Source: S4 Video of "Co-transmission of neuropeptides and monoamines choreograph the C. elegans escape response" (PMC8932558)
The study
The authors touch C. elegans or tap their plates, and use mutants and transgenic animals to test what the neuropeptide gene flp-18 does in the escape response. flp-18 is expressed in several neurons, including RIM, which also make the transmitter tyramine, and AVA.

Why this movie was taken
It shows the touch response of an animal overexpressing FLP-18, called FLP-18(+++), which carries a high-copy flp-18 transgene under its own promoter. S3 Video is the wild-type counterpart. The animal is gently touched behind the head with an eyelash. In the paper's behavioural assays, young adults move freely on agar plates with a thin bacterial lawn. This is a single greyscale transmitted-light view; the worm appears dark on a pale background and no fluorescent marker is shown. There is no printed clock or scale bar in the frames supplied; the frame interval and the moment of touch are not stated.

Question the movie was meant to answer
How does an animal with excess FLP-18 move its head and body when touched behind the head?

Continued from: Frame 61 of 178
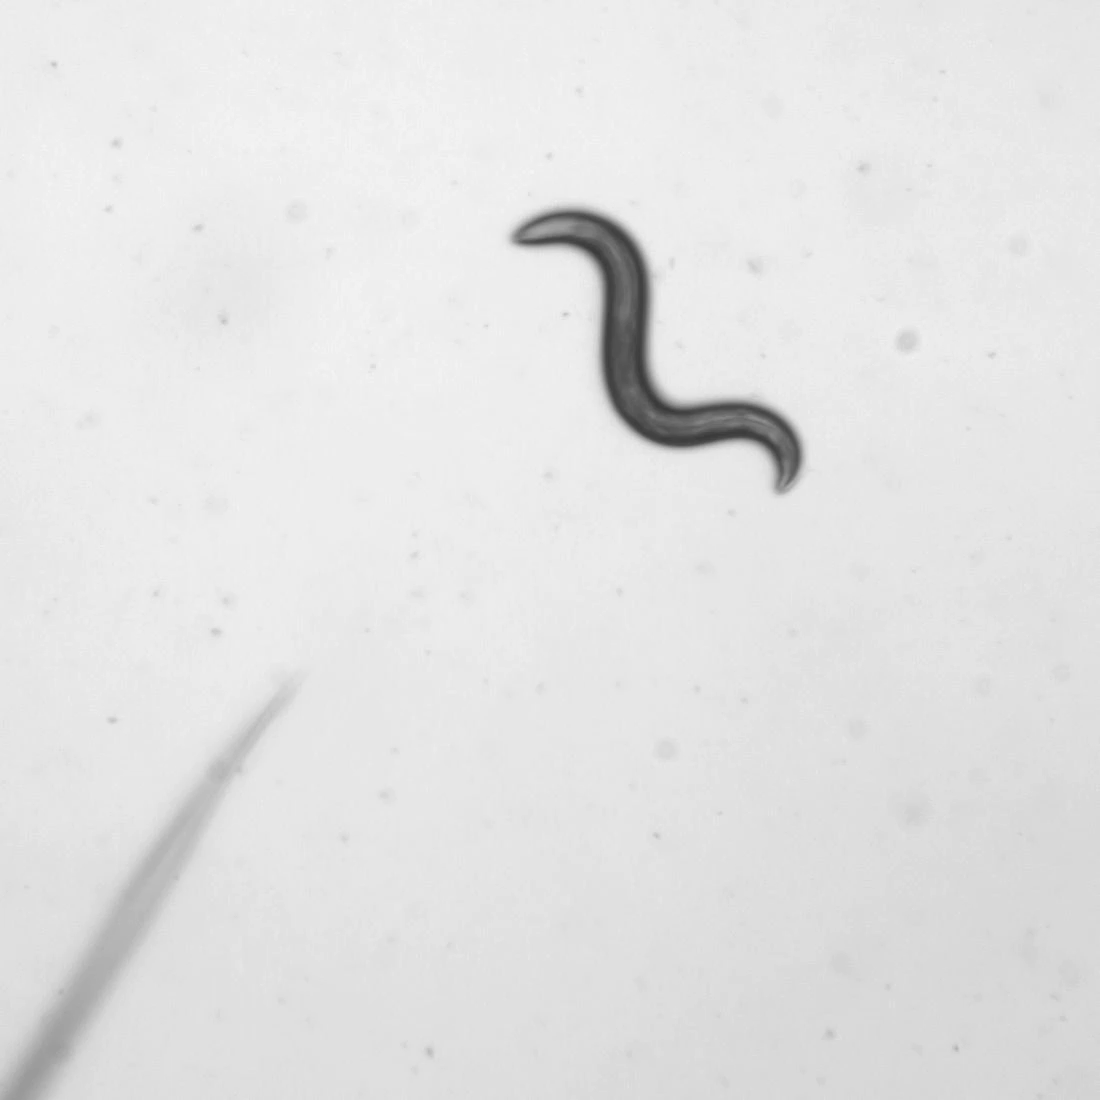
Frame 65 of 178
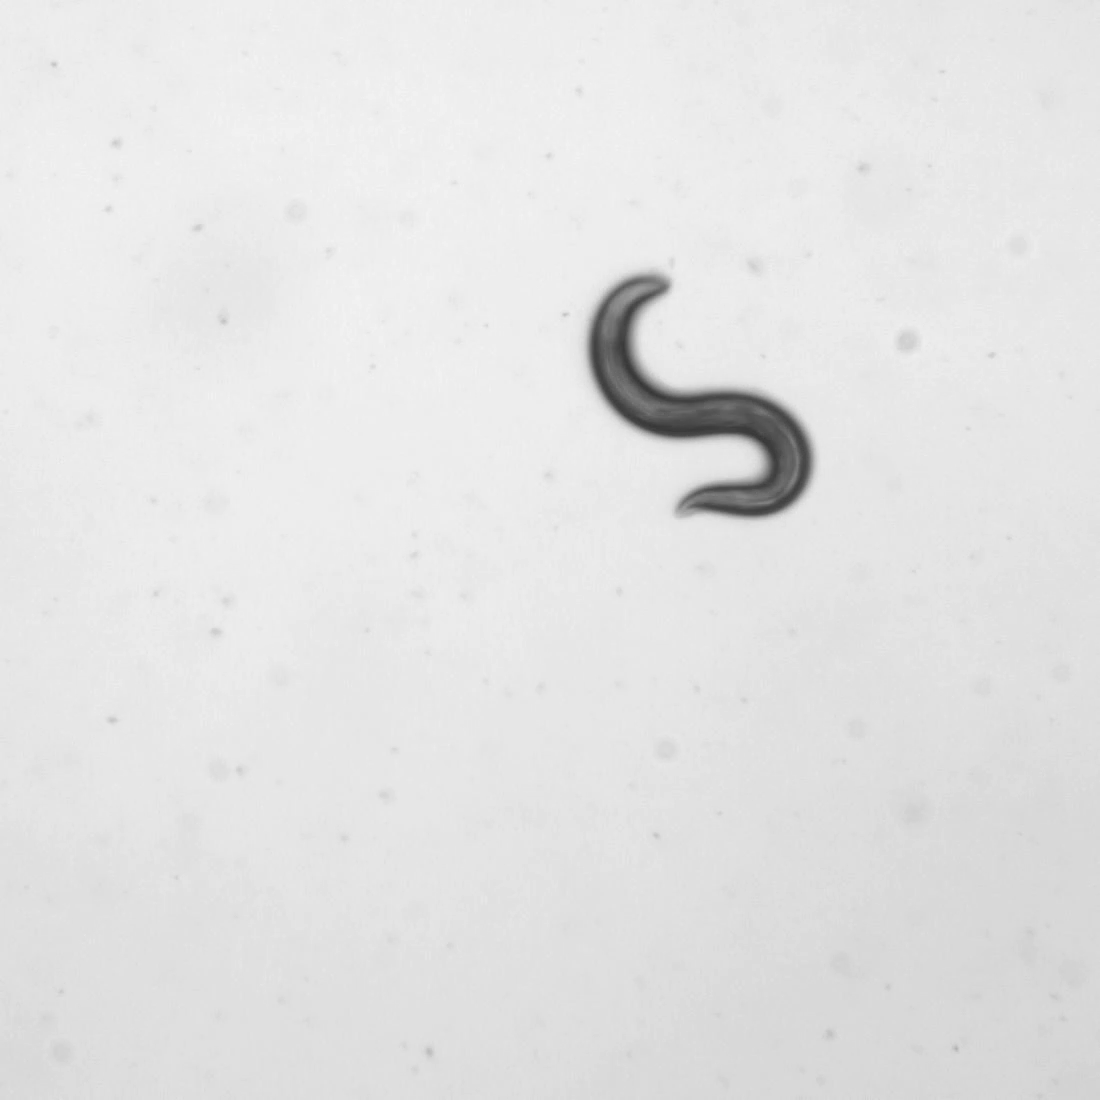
The worm is now clearly reversing, which confirms the switch suggested in the last note. The nose withdraws while more of the body passes backward through two bends that stay nearly fixed on the agar. The tail lengthens beyond the posterior bend and its tip begins to bend the other way, starting the next tail-to-head wave. With the eyelash gone, this is self-driven propulsion, probably by AVA and A-type motor neurons.

The head does not stay straight. Its original arc disappears as it is drawn back, then over the last steps head and neck bend steadily to the opposite side, joining the midbody bend in a deep curl. Because the neck leaves its old track, it is not simply being towed. The midbody wave may be spreading forward, or neck muscle may be contracting despite tyramine-driven inhibition. Excess FLP-18, by raising muscle excitability, could favour such deep bending, but that is a guess without the wild-type comparison. One sustained bend also differs from side-to-side head swinging, which is not seen here.

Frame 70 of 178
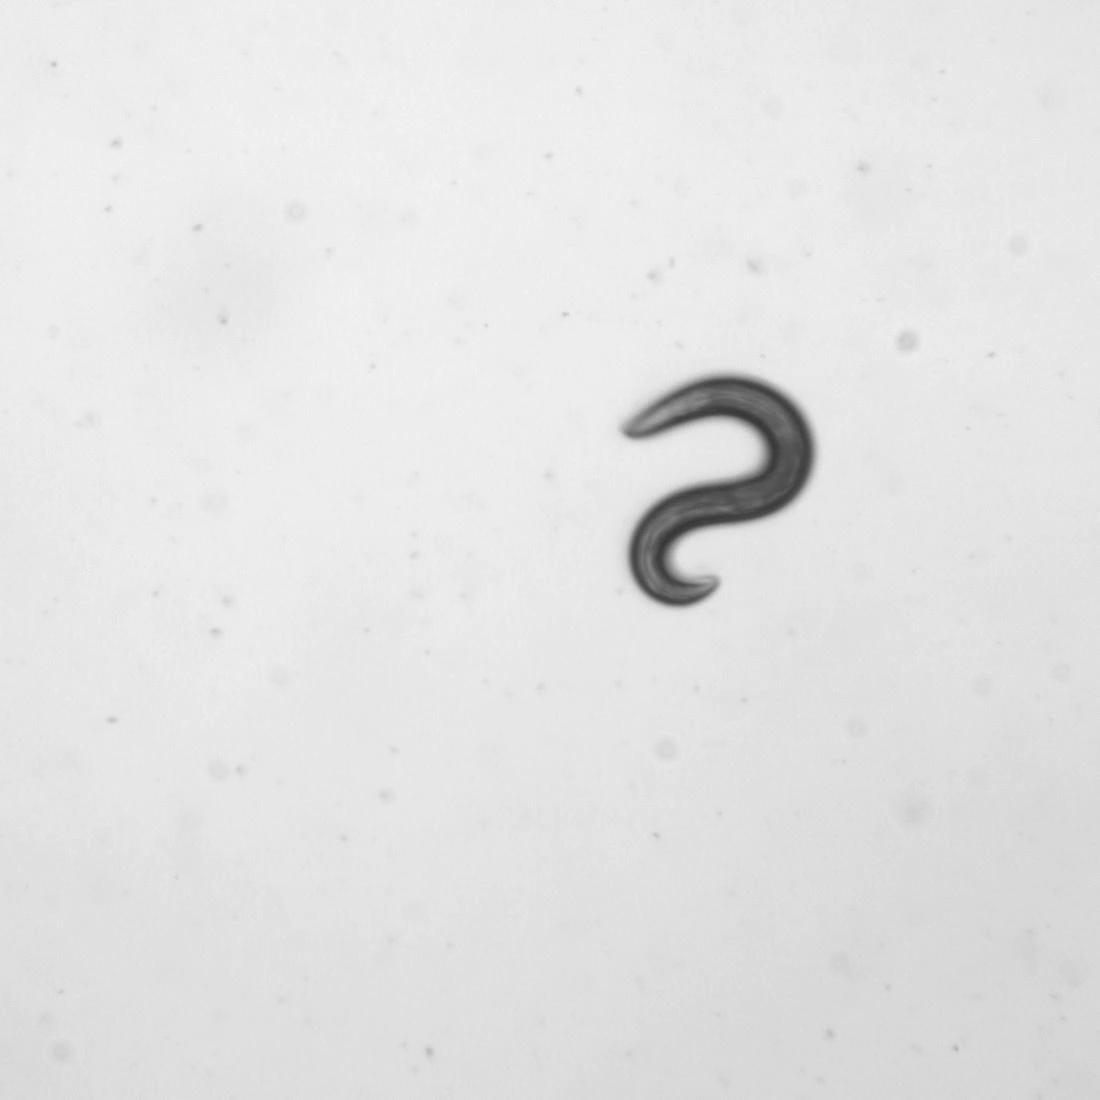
The worm is backing up strongly, with bends passing from tail to head. Its large middle bend stays nearly fixed on the agar while progressively more anterior body slides into it. The body withdraws by roughly 30% of its length, and the tail leads into a new hook that deepens as more posterior body enters it. Each segment is probably taking up the bend from the one behind as A-type motor neurons remain driven by AVA.

The head is partly towed but not quiet. Its deep curl opens, the nose tip flexes back into the curl for about two frames, and then the head straightens and crosses to the other side of the path just vacated by the neck. That open-and-recurl is too quick to be the body wave, so head muscle is probably still contracting on its own rhythm. Tyramine may be relaxing neck muscle through LGC-55, but suppression looks incomplete here.

The body bends are deep, turning through nearly 180 degrees; in the wild-type S3 Video the bends early in backing turn through about 130 degrees. Raised muscle excitability from excess FLP-18 is one possible reason. The bent posture is not yet an escape turn, since the tail still leads.

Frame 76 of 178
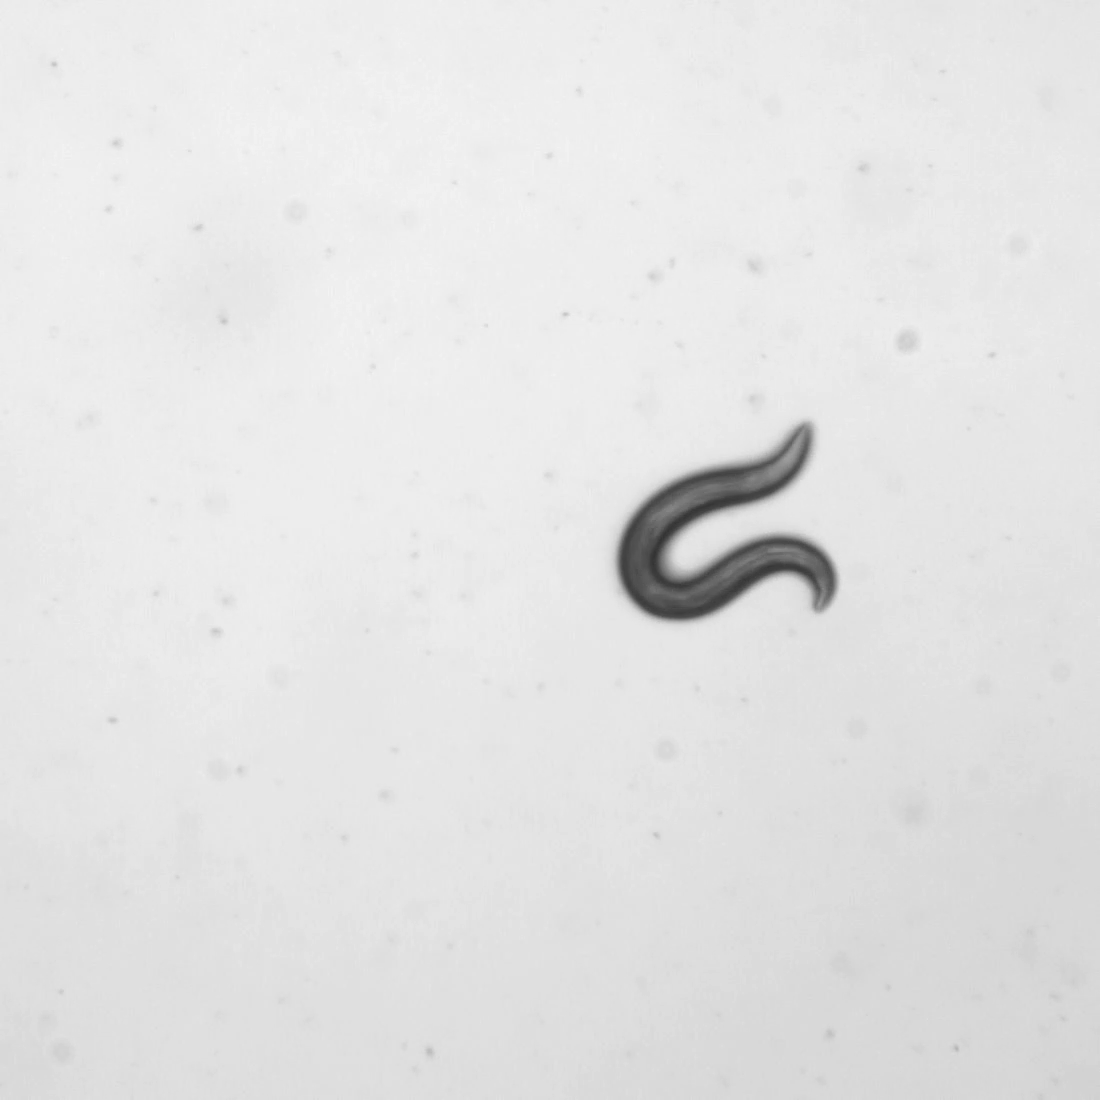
The worm sustains its reversal and starts another backward wave. The former tail hook stays nearly fixed on the agar and becomes the deep midbody bend as more anterior body slides into it, while the tail straightens out of it and curls to the opposite side. A-type motor neurons are therefore probably still driven by AVA, so excess FLP-18 does not prevent sustained backing here.

The head is mostly drawn backward around the bend just vacated by the neck. It then uncurls abruptly and the nose swings outside that track, before being pulled in as a shallow bend to the same side. Because the nose leaves the track, passive towing is not the whole explanation: the inner neck muscles may be relaxing, perhaps through tyramine and LGC-55, or the outer muscles contracting. A single unbending is not repeated head swinging, so suppression remains plausible but unproven.

The body's deep U is not an escape turn, because the tail still leads. Whether FLP-18 deepens it needs the wild-type comparison.

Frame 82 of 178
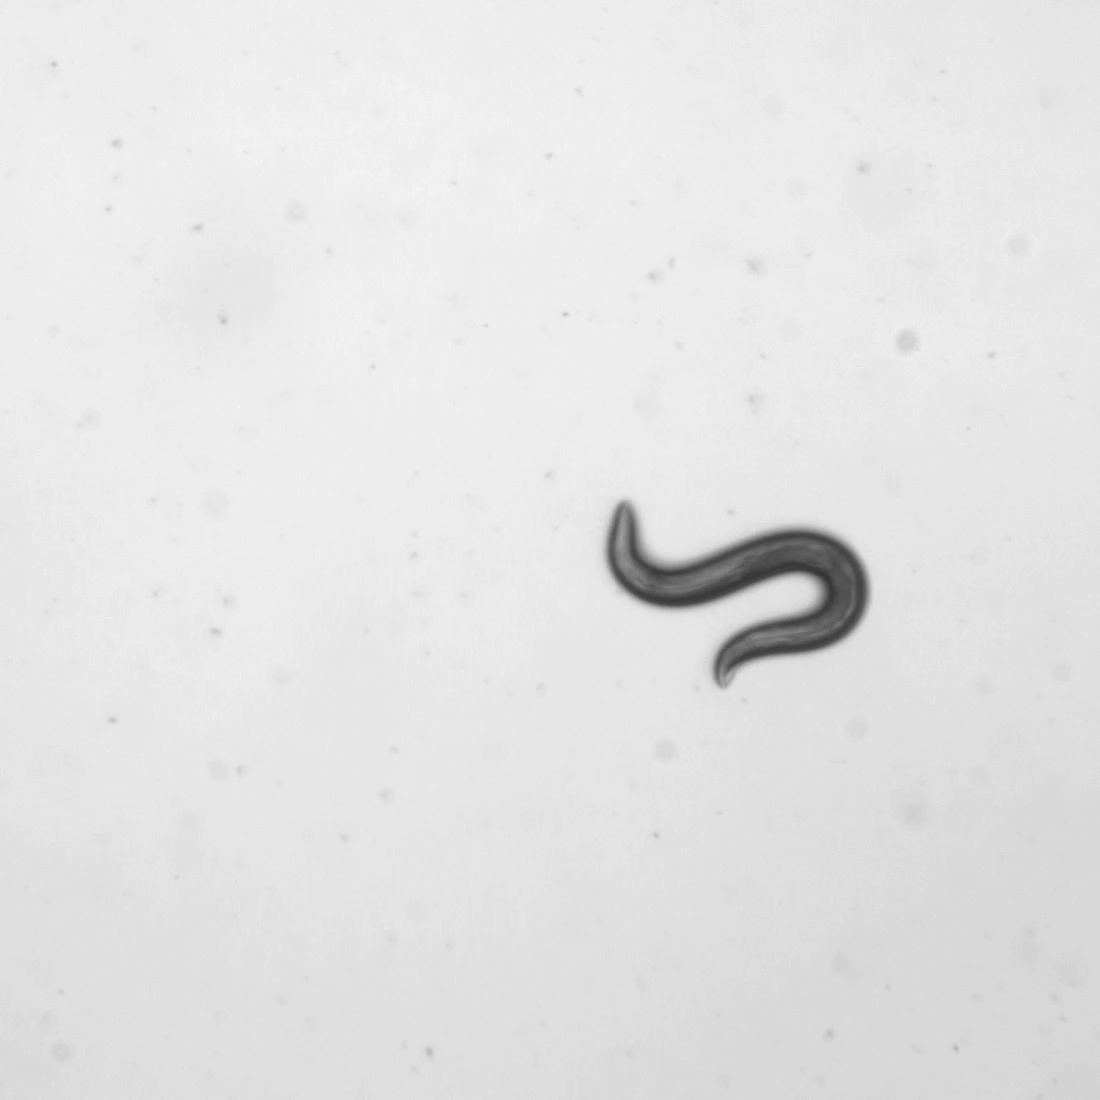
The worm sustains its reversal and repeats the backward wave as a near mirror image, so AVA-driven A-type motor neurons probably still alternate well with excess FLP-18. The tail hook becomes the next deep bend as more body enters it, and the tail then straightens and starts curling the other way. Meanwhile the nose retreats by about a third to two-fifths of a body length.

The head's shallow opposite bend fades as it is drawn in, and the head is then towed around the older U-bend into a curl of about 90 degrees. In the last two steps it begins to uncurl, carrying the nose toward the outer edge of the old track. This is the same unbending noted before, at the same point in the wave, when the U-bend reaches the neck, and this time no extra nose flex is superimposed.

The head is therefore mostly tied to the body rhythm in this half-wave. That is not the straight, quiet head expected of full tyramine-driven suppression: in the wild-type S3 Video the head bends less while backing, peaking at about 55 to 70 degrees, and follows its track closely. The body bends stay deep, consistent with increased muscle excitability but not proof of it.

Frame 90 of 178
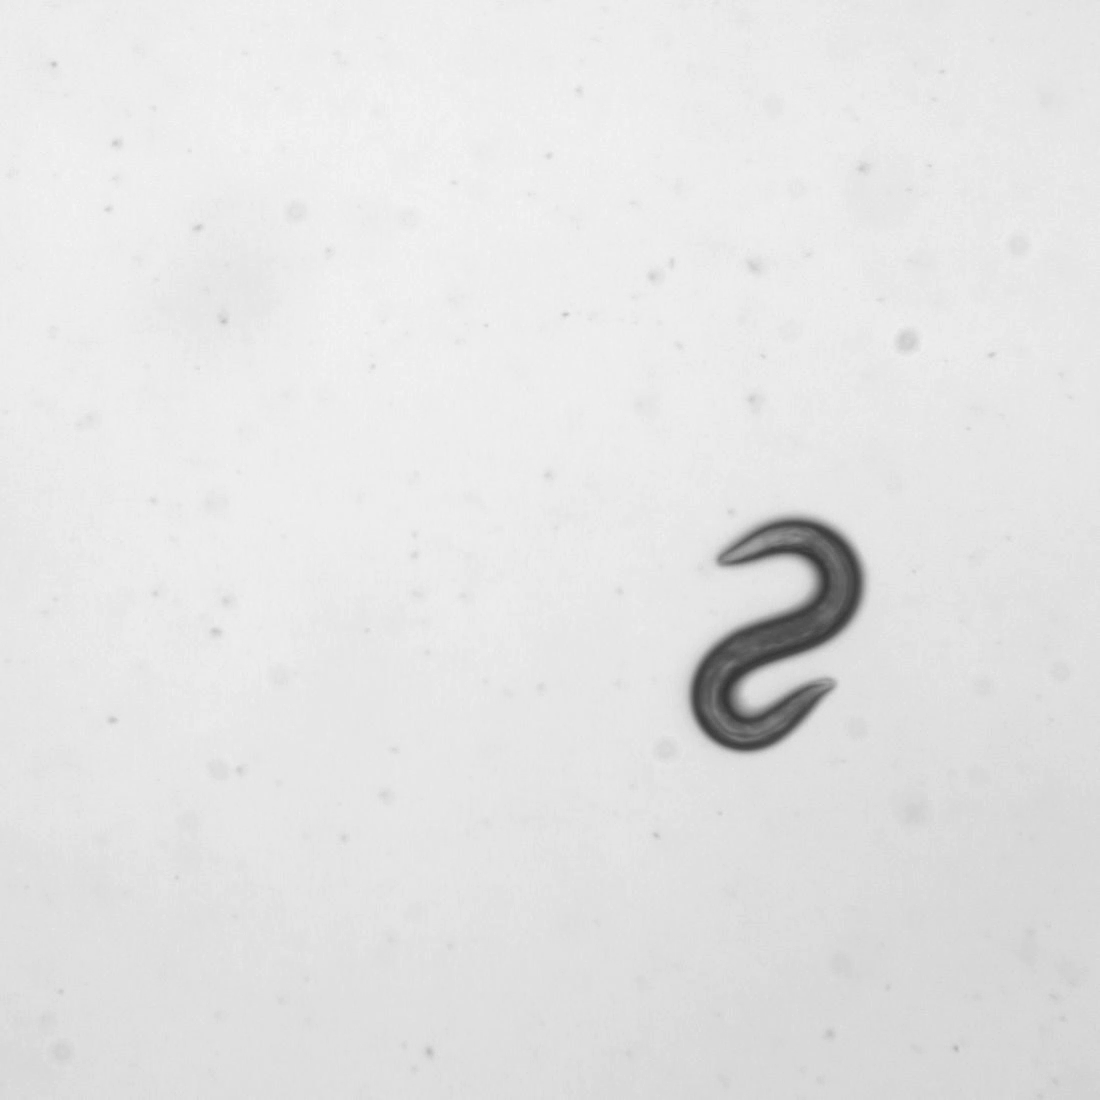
The worm is still reversing but has slowed by about a third, from roughly 6% to 4% of its length per frame, and has laid down most of another half-wave. The U-bend behind the neck stays nearly fixed on the agar as more anterior body slides into it. The tail curls tightly, then straightens out behind a new opposite bend, leaving the body in a deep S. A-type motor neurons probably remain under AVA drive, and no escape turn has begun.

The head is not simply towed. Within about three frames it sweeps out of its curl, through the last bend's track and slightly beyond, faster sideways than the body is backing. It then joins the U-bend's arc, and its tip flexes slightly the other way as it is drawn in. Wave-linked neck contraction, plus a little independent nose movement, probably persists despite tyramine. Passive release of the curl could explain part of the sweep. In the wild-type S3 Video the nose stays close to its track until the approach to the turn.

Excess FLP-18 could favour deep bends and an incompletely quiet head by raising muscle excitability, but that is a guess. In hyperexcitable acr-2 mutants, FLP-18 acting partly through NPR-5 in muscle instead damps contraction [PMC3642046].

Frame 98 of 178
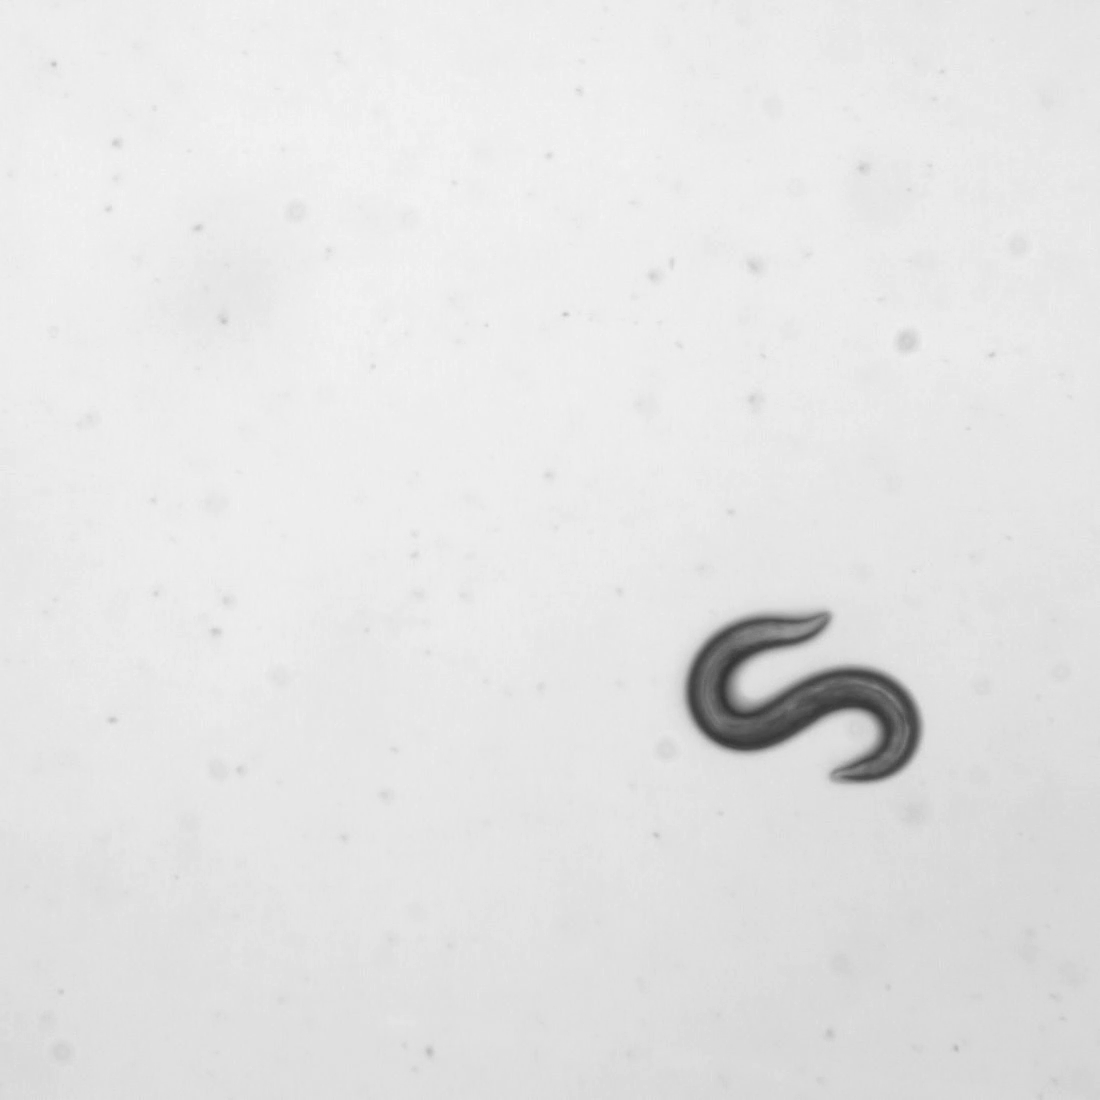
The worm keeps reversing and completes another half-wave, ending as a near mirror image of its last posture. The pace is about that of the last interval, nearly 5% of a body length per frame, but half-waves now take nine to ten frames instead of the seven to eight early in the reversal, so the backward rhythm is slackening although AVA drive evidently persists. The bend that was just ahead of the tail stays almost fixed on the agar and becomes the bend behind the neck. Meanwhile, the tail pushes out, curls to the opposite side and deepens into a new hook as posterior muscle enters the bend.

The head is first towed around the old curl, then straightens abruptly in about two frames, carrying the nose only to the track's outer edge. This smaller excursion suits passive release or relaxation of the inner neck muscle better than the wider sweep did. The tip flexes back briefly once, and the head is then pulled in fairly straight. One small flex is not vigorous swinging, so partial head suppression remains plausible, probably alongside wave-linked neck activity.

The tail still leads, so no escape turn has begun. The bends, at nearly 200 degrees, are deeper than the roughly 145 degrees late in backing in the wild-type S3 Video, and this reversal has already outlasted that animal's, assuming the two were filmed at the same rate.

